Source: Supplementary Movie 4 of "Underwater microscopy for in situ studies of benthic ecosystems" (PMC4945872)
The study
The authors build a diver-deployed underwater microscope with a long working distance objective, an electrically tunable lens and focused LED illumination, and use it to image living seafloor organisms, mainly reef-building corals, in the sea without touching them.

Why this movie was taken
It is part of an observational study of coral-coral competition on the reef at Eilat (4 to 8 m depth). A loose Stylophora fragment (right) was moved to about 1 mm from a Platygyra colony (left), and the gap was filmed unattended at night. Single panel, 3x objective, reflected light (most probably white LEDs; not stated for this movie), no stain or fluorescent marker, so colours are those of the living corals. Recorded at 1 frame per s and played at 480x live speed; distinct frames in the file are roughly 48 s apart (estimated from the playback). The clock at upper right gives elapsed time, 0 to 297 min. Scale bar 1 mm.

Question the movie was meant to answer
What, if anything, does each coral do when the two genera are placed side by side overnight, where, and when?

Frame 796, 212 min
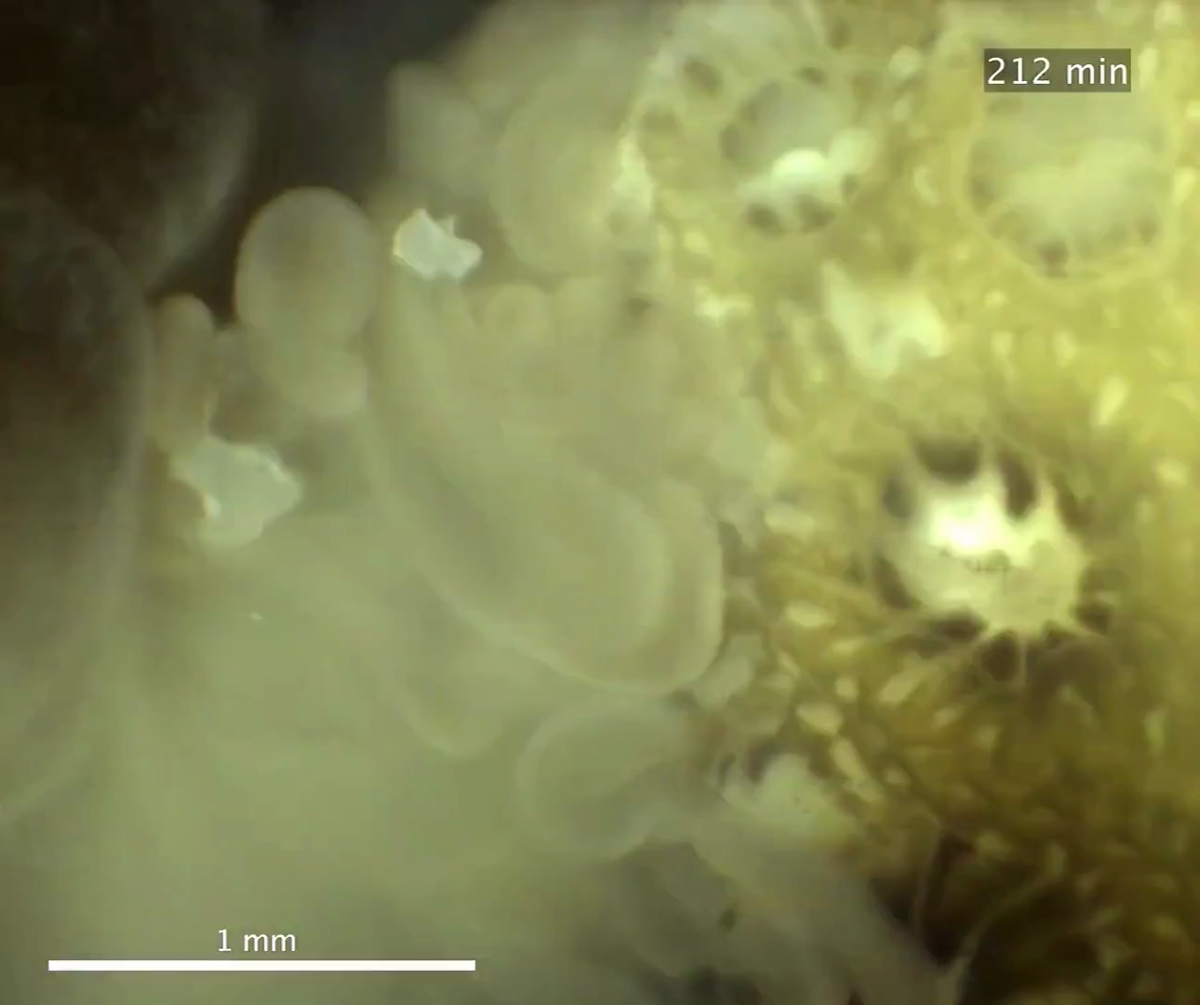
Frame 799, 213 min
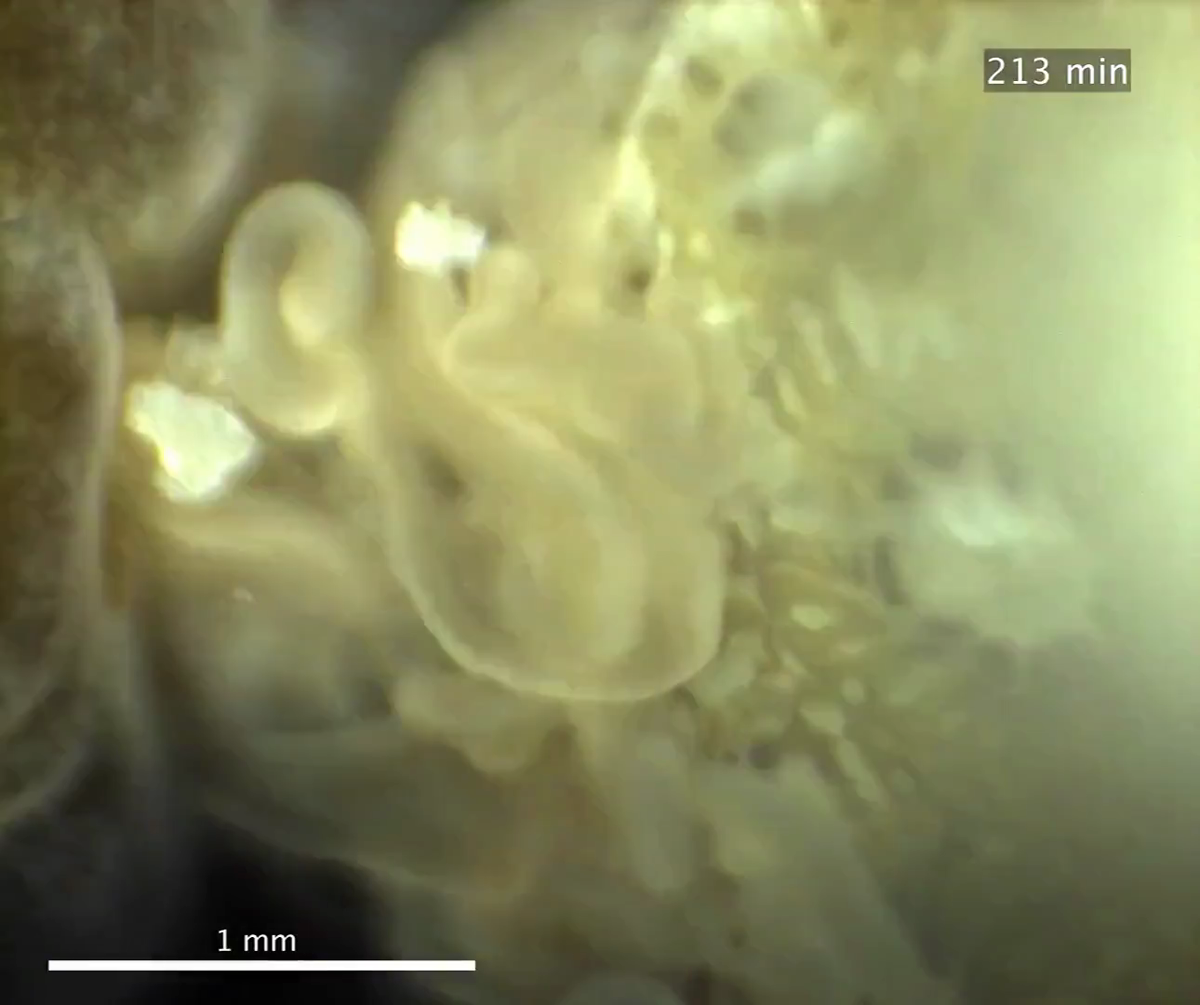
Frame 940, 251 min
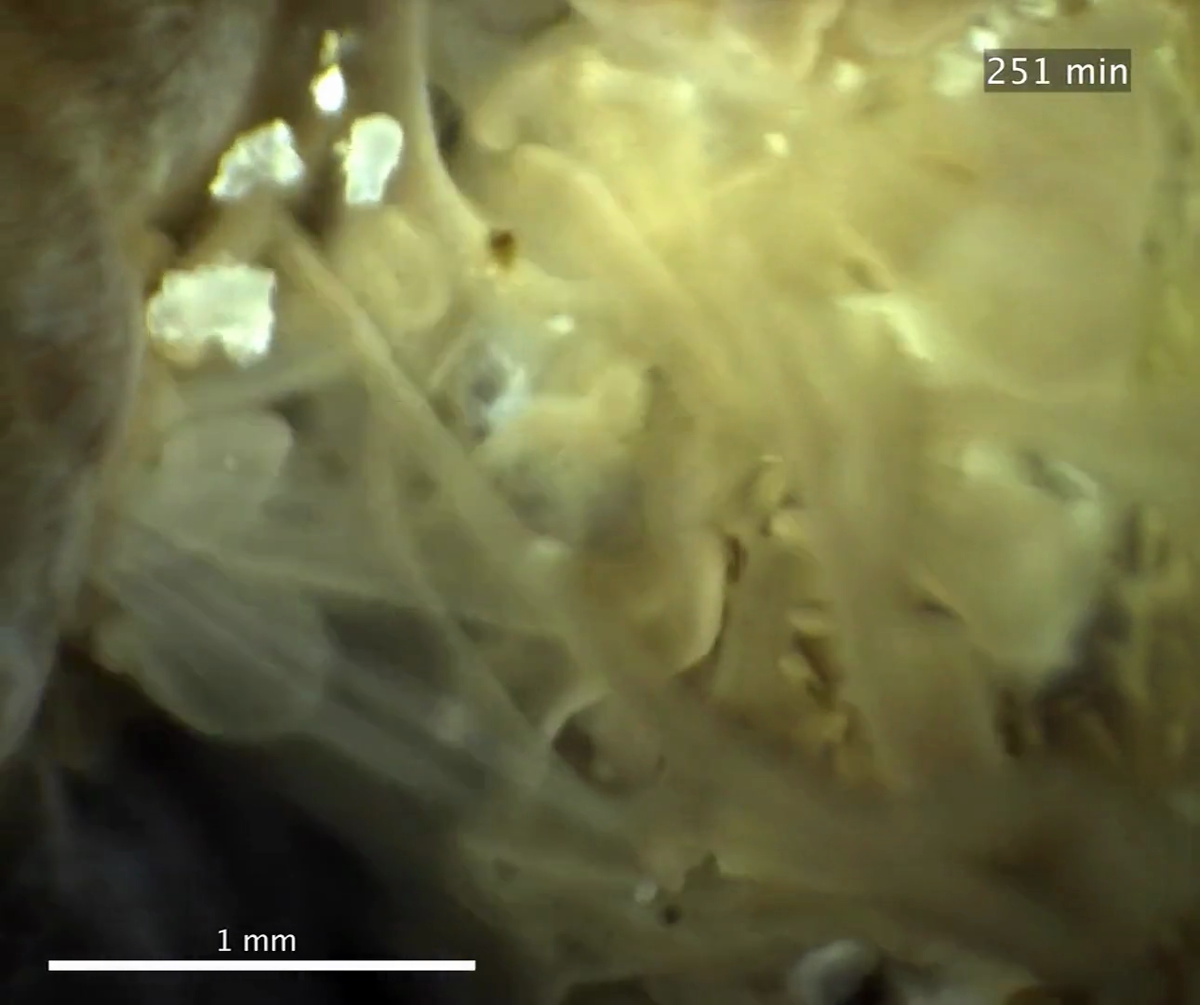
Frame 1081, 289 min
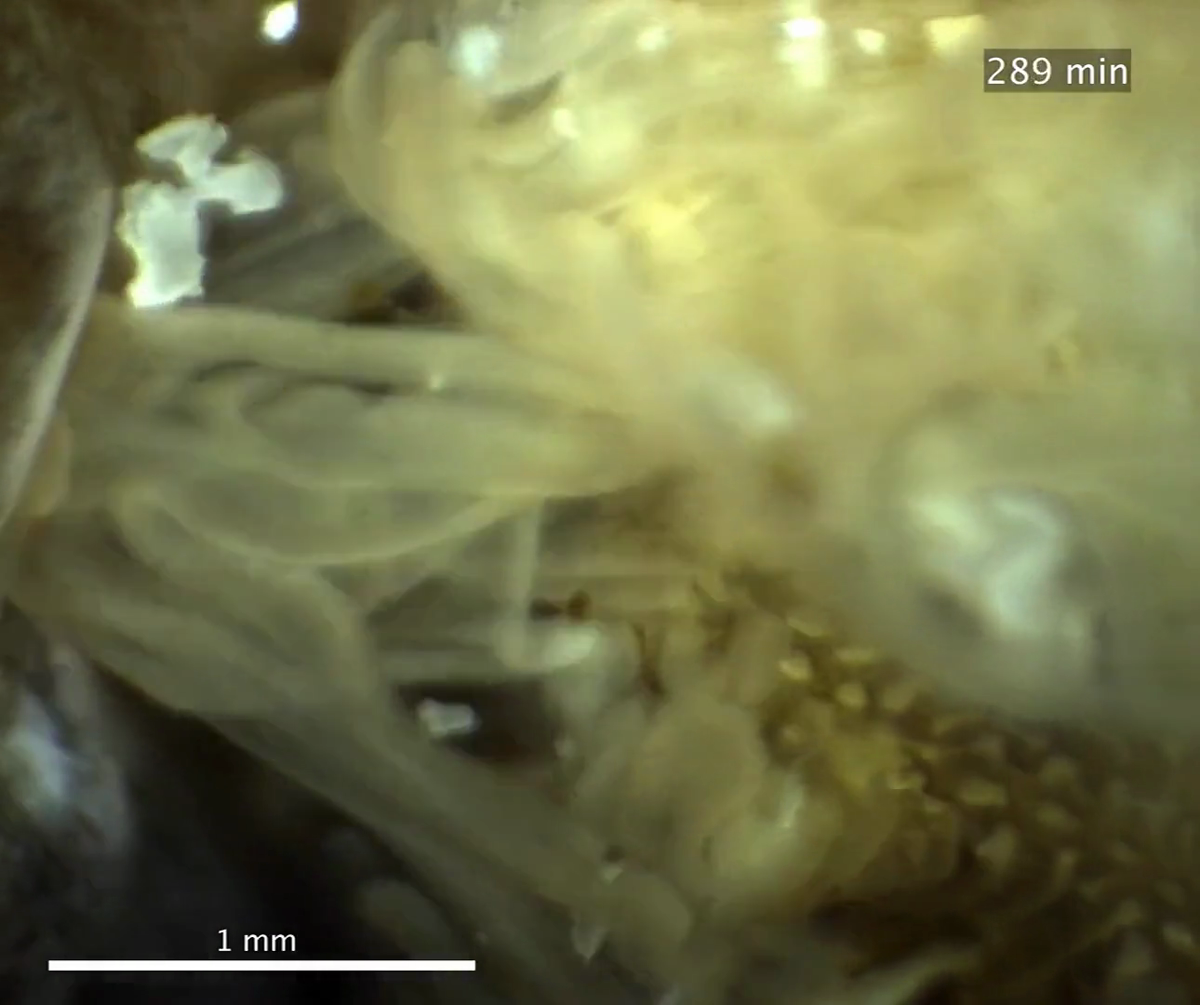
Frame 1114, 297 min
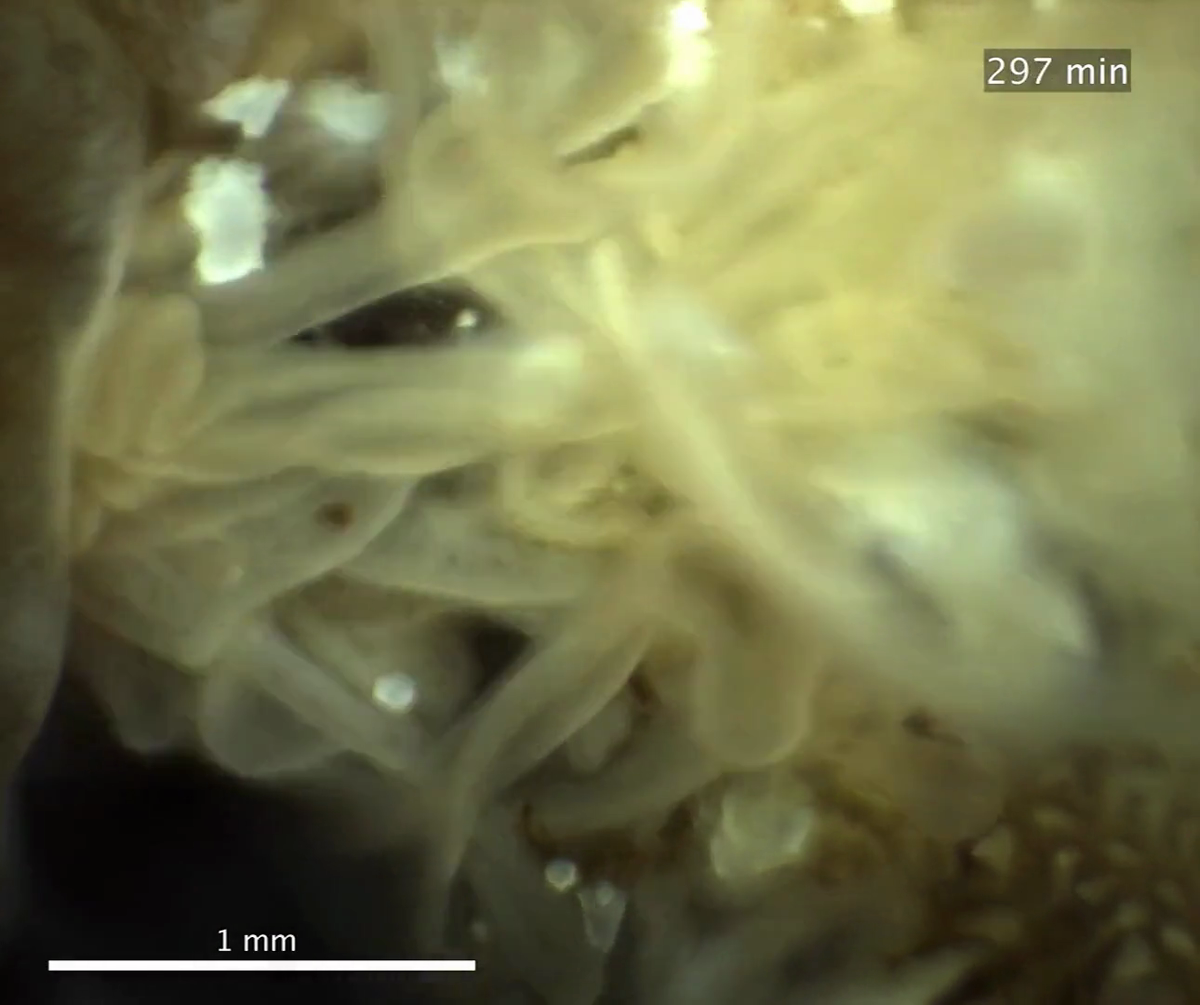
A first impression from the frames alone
White remnants lie at former polyp sites while pigmented coenosarc survives under filaments. Seen: one pale, hollowed patch near the border (238-271 min) lies about where the edge crown stood, and another persists over the inner cup (263-297 min). Coenosarc re-exposed at 271-289 min is still brown between pale bumps, and similar bumps were there at 0 min, so the bumps alone do not show tissue loss. Inference: polyps may be hit first because they have thin tissue, open mouths or richer food cues, while coenosarc resists for an hour or more. White tentacles, mucus or skeleton could each give the white.

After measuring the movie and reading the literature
White patch began as retracted coral polyp tentacles
The white patch on one coral polyp was already there, as its own pulled-in pale tentacles, before the neighbour's digestive filaments covered it, so this single recording does not show polyps being digested before the tissue between them.

What cannot be tested comes first. Nothing in the movie measures viability, polyps and coenosarc were not exposed to filaments for equal times, and coenosarc right at the attacked edge could not be followed after about 230 min. There is one recording and no replicate: Movie 5's top-right panel is the same recording, matched in 5 of 5 sampled frames.

The idea was that Platygyra's digestive filaments destroy Stylophora polyps first, leaving white remnants, while pigmented tissue between them survives. White lies on only one of the two polyp cups named.

That one, the inner cup, has an ordinary beginning. The polyp pulls in its crown at 202-208 min, and its pale tentacle tips form a bright rosette while surrounding tissue is still open. The lobes swell and spread as filaments arrive at 227-236 min. Later white sits in the same registered cup, and its whiteness above the surrounding tissue is lower than before contact (0.21-0.24 against 0.33). In Movie 3, one Stylophora polyp twice contracted into a similar white cluster and extended again.

Several measurements go against a simply resting polyp. The uncorrected white area grew. The surroundings became paler, the patch became much stiller after about 260 min, and it did not reopen. Haze and overlying filaments could do this, but so could injury or death. What is shown is that the white began before filament cover; what the polyp had become by the end is inferred.

The border patch is not on the edge polyp's cup. It lies about 0.35-0.4 mm toward the gap, outside the original edge, changes size and is nearly gone by about 282 min. It does overlap the reach of the formerly extended crown. The cup, glimpsed at 200-202 min, was dark with a grey-brown strip. I infer loose material among the filaments; a torn piece of polyp remains possible.

The coenosarc part holds as a description. Its original bump pattern and brown colour are recovered late, although colour is weaker in some partly covered frames. But that patch was seen in 61% of frames, and no unmatched gap exceeded about 11 min, so an hour's resistance under filaments is not shown.

The paper reports the attack and the start of digestion. Its photograph linked to Movie 5 shows a branch tip stripped to white skeleton afterwards, suggesting that surviving coenosarc was a passing stage, though the photograph cannot be aligned to this field. Infected Pocillopora loses coenosarc before polyps, so a polyp-first order would matter if shown. Here it is not.

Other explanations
1. Polyps digested first while coenosarc resists: about 10%. For: the edge crown vanishes within minutes at 192-202 min; the inner patch becomes still and does not reopen; brown coenosarc remains. Against: retraction gives the same disappearance; white precedes cover; cover of coenosarc was intermittent; 2 polyps, 1 recording.
2. Bare skeleton in the inner cup by 297 min: about 10%. For: exposed skeleton next day (Supplementary Fig. 6b); larger uncorrected white area. Against: white before contact; ring-corrected whiteness not increased.
3. Border patch is a remnant of the edge crown or of a deeper polyp that projected into the gap: about 25%. For: overlap with the extended crown. Against: not traceable from the crown, buried from about 203 to 235 min.
4. Focus, haze or display artefact: under 5% for the patches' existence, since both persist over many frames; haze does affect areas and stillness.

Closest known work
Nearest: PMC4945872 (source, opened): the same event, filament attack and digestion of the Stylophora tip; no tissue order in the passages read. Left as new: nothing established; only the untested order.
PMC9723675 (opened, passages): Vibrio infection of Pocillopora; coenosarc lysed within about 3 h while some polyps survive. Opposite order, different cause.
PMC5580424 (opened, passages): heat-induced bail-out; polyps withdraw from coenosarc and detach. Detachment is not seen here.
PMC7430897 (opened, passages): introduction says corals in contact may attack with mesenterial filaments; no tissue order in passages read.
Seven searches showed no title or opening reporting polyp-first digestion by filaments; the older, non-open literature was not reachable.

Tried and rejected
Movie 5 top right as replicate: rejected, same frames. Border patch as whitened edge cup: rejected by registration. New whitening at the inner cup: uncorrected area says yes, ring-corrected says no; I favour the corrected measure because the whole field pales. Late coenosarc as filament texture: rejected, frame-1 pattern recovered above null. My earlier bound of 35 min for coenosarc cover came from sparse frames; the full series shortens it to about 11 min. Stillness as a death test: inconclusive, since overlying filaments and haze smooth the image.

